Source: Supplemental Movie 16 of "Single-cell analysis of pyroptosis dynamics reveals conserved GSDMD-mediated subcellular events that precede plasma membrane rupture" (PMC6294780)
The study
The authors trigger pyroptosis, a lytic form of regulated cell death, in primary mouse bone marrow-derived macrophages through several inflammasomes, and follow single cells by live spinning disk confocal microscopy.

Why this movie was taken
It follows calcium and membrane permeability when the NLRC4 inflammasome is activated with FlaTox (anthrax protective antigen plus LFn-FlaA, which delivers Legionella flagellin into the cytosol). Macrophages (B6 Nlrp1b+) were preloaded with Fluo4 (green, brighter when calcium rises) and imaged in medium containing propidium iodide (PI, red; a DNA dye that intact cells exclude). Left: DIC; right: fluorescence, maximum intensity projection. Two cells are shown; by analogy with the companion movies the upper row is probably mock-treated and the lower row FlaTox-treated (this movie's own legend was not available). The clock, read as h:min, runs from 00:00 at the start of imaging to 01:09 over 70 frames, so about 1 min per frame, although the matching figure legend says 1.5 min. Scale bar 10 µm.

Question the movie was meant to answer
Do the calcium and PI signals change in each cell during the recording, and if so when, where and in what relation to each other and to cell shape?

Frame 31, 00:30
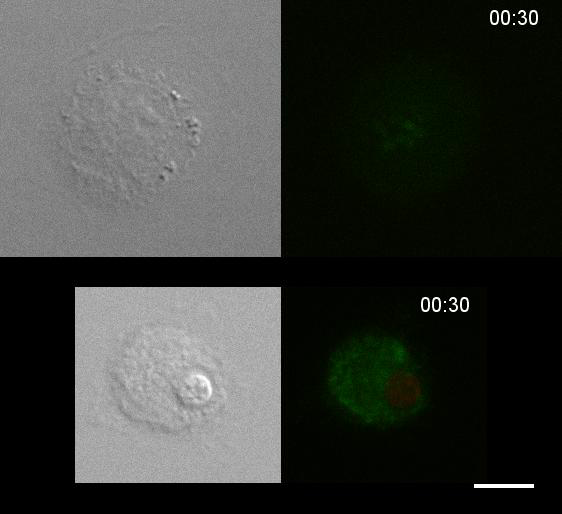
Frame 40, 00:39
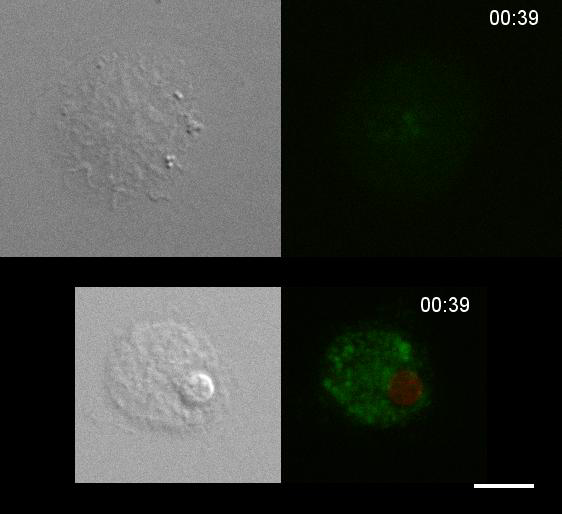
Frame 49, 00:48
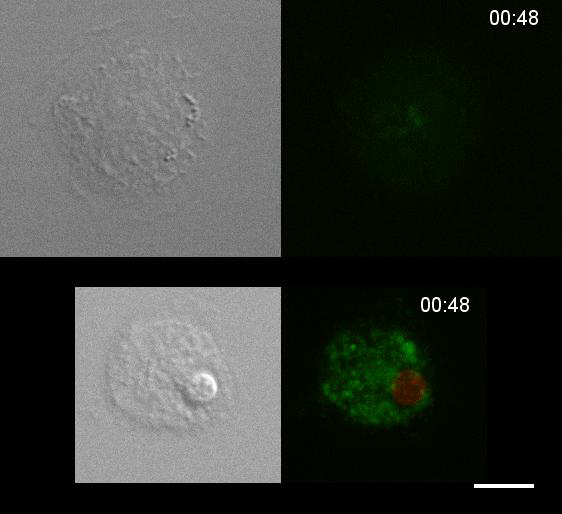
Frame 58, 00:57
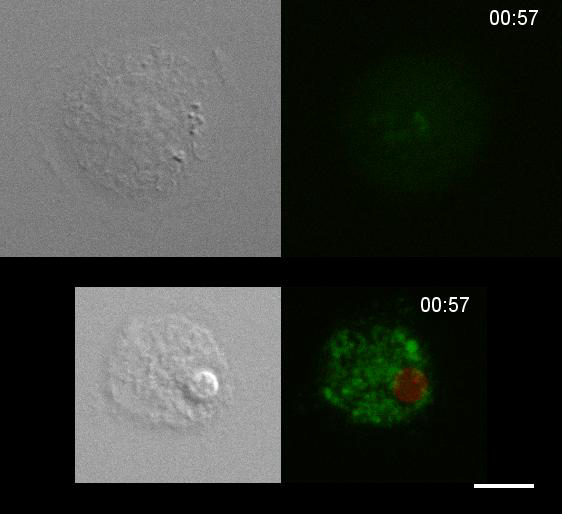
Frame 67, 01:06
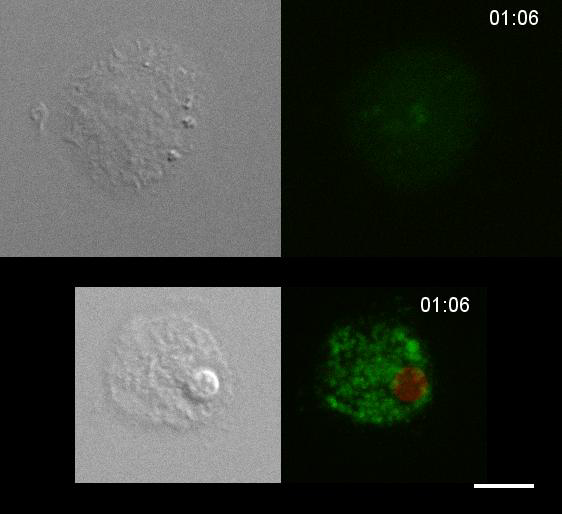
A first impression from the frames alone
Fluo4 rises a second time in organelle-like clumps after the plasma membrane admits PI. Frames: Fluo4 jumps at 00:21, dims by 00:23 as PI appears, then climbs to the end of the recording. It shifts from an even haze to clumps and ends brighter than the first peak, while the nucleus stays clear. Knowledge: a freely diffusing cytosolic dye of about this size should leave through openings that admit PI. Inference: a large dye fraction sits behind membranes that outlast the plasma membrane, and these compartments slowly take up calcium, lose acidity or compact. The late Fluo4 may therefore report organelle permeability, a second and slower barrier failure within the corpse, and not cytosolic calcium.

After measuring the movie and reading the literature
Dead macrophage's calcium dye brightens again; cause open
In three of three filmed pyroptotic macrophages the calcium dye dims as the outer membrane opens and then brightens again in clumps, for 45 minutes in this movie, but because the medium still contained the dye, the late glow cannot yet be assigned to calcium entering organelles rather than to continued staining of the corpse.

The cause of the late glow could not be tested. The deciding experiments, dye-free medium, calcium removal after PI entry, a calcium-insensitive dye and organelle markers, are not in the movies or the figures opened.

The observation itself is sound. In the one FlaTox-treated macrophage, Fluo4 flashes through the whole cell, falls as PI becomes measurable in the nucleus, and climbs until the end. Net cytoplasmic signal goes 6.5, 28.0, 19.5 and 55.0 at frames 21, 22, 24 and 70, and total cell light nearly doubles over the first peak. Haze turns to clumps, with relative texture rising from 0.08 to 0.21. The nucleus is dimmer rather than clear, and it also rises late. Dip, rise and clumps appear in 3 of 3 dying Fluo4 cells filmed, after FlaTox, LeTx and LPS, though the LPS cell barely passes its first peak before its movie ends. One corpse without Fluo4 stays nearly dark in cytoplasmic green.

The first reader read this as surviving organelles taking up calcium. That assumed all the dye was inside at the start. The Methods instead place cells in medium containing 2.5 µM Fluo4. Background green rises in 3 of 3 Fluo4 movies, the mock cell here rises 1.6 to 1.8 fold, and one GSDMD-deficient cell that never admits PI gains integrated signal from 321k to 590k. Continued staining of the corpse is therefore a real confound.

Several measurements speak against bath staining as the whole story. The GSDMD-deficient cell levels off while background climbs, and relative to mock only about 1 of 28 such cells clearly rises. Punicalagin-treated cells are flat relative to mock. The mock in Movie 15 gains little, and the corpse gains far more than its live neighbour. Mock-normalisation hides any shared rise, so these plots limit the idea without excluding it.

I favour a mixture: loss of soluble dye unmasks dye in membranous structures, seen within minutes in Movie 15, and the open corpse then gains more from the medium. The second part is inference. Calcium entry into a surviving compartment remains possible, but TMRM was lost before clear Sytox entry in the cell measured and LysoTracker was gone in the one inspected, so active mitochondria or still-acid lysosomes are unlikely.

The paper plots the dip and second rise to +8 or +9 minutes and pictures the clumps (Figs 7, 8, Supplementary Figs 8, 10, 14) without comment in the passages read. Retention of organelles after loss of cytosolic dye is published. What remains is one 45-minute continuation and a caution: late Fluo4 in these corpses should not be read as cytosolic calcium.

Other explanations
(1) First reader's idea, pre-loaded dye in organelles that outlast the plasma membrane and slowly take up calcium or lose acidity: about 25% as the main cause. For: organelles are retained in pyroptotic corpses (PMC10611922); clumps appear at once after haze loss; live control cells load little relative to mock. Against: dye in the medium; TMRM collapses before Sytox is clear in 1 of 1 cell (43 to 14 at frames 37-38) and LysoTracker is gone by eye in Movie 10 (1 of 1 cell), in line with the paper's population figures, so uptake by energised mitochondria or late lysosomal de-acidification is unlikely; ER or passive leak remain. (2) Fluo4 already in the cell binding to, or concentrating on, condensing remnants: about 20%; not separable here from bath staining. (3) Autofluorescence or dye bleed: under 3%; without Fluo4 the corpse cytoplasm goes only 3.2 to 4.5 while its Sytox nucleus goes 3 to 107, though display scaling differs between movies. (4) Focus, flattening, drift: about 5%; could sharpen clumps but not triple integrated light. (5) Saturation or duplicate frames: excluded in the main movie; Movie 15 saturates in a few pixels late, which understates its rise. Shares are judgements.

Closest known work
Nearest: PMC6294780 (opened), the source, plots the dip and second rise and pictures the clumps to +9 min. Left as new: only that the rise continues for 45 min in this one movie, and the caution about dye in the medium. PMC10611922 (opened, passages): pyroptotic RAW cells lose cytosolic calcein violet just before PI while MitoTracker-labelled organelles stay; same loss and retention, no calcium dye, no late brightening. PMC11695261 (opened, passages): nigericin-treated macrophages with Fluo-4 added with the stimulus; calcium peaks 1-2 min before rupture and Fluo-4 is then lost. This counts against a general late rise, or against general bath staining, but stimulus, dye handling and processing (background subtraction) differ. PMC5682879 (opened, passages): order of permeability, loss of mitochondrial activity and loss of fluorescent proteins; no Fluo4 in the passages read. PMC7181174 and PMC8688924 (search openings only): ER loading by mag-fluo-4 ester; mitochondrial calcium retention in permeabilised cells. No paper found on late Fluo4 gain in pyroptotic corpses; title and abstract searches only.

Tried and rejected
Pattern correlations without registration fell below zero because the corpse drifts several pixels; repeated with registration. A mock mask from late frames overstated the mock rise (11.6 to 30.4); replaced by a fixed box. A Movie 15 mock mask had caught the clock; replaced. Raw maxima in a check included the clock; not used. The GSDMD-/- figure of 44 to 105 used a fixed late-frame mask and included background; replaced by integrated net signal, which shows a smaller rise and a plateau. Autofluorescence and bleed tested in Movie 8 and rejected. Movie 10 inspected by eye only.

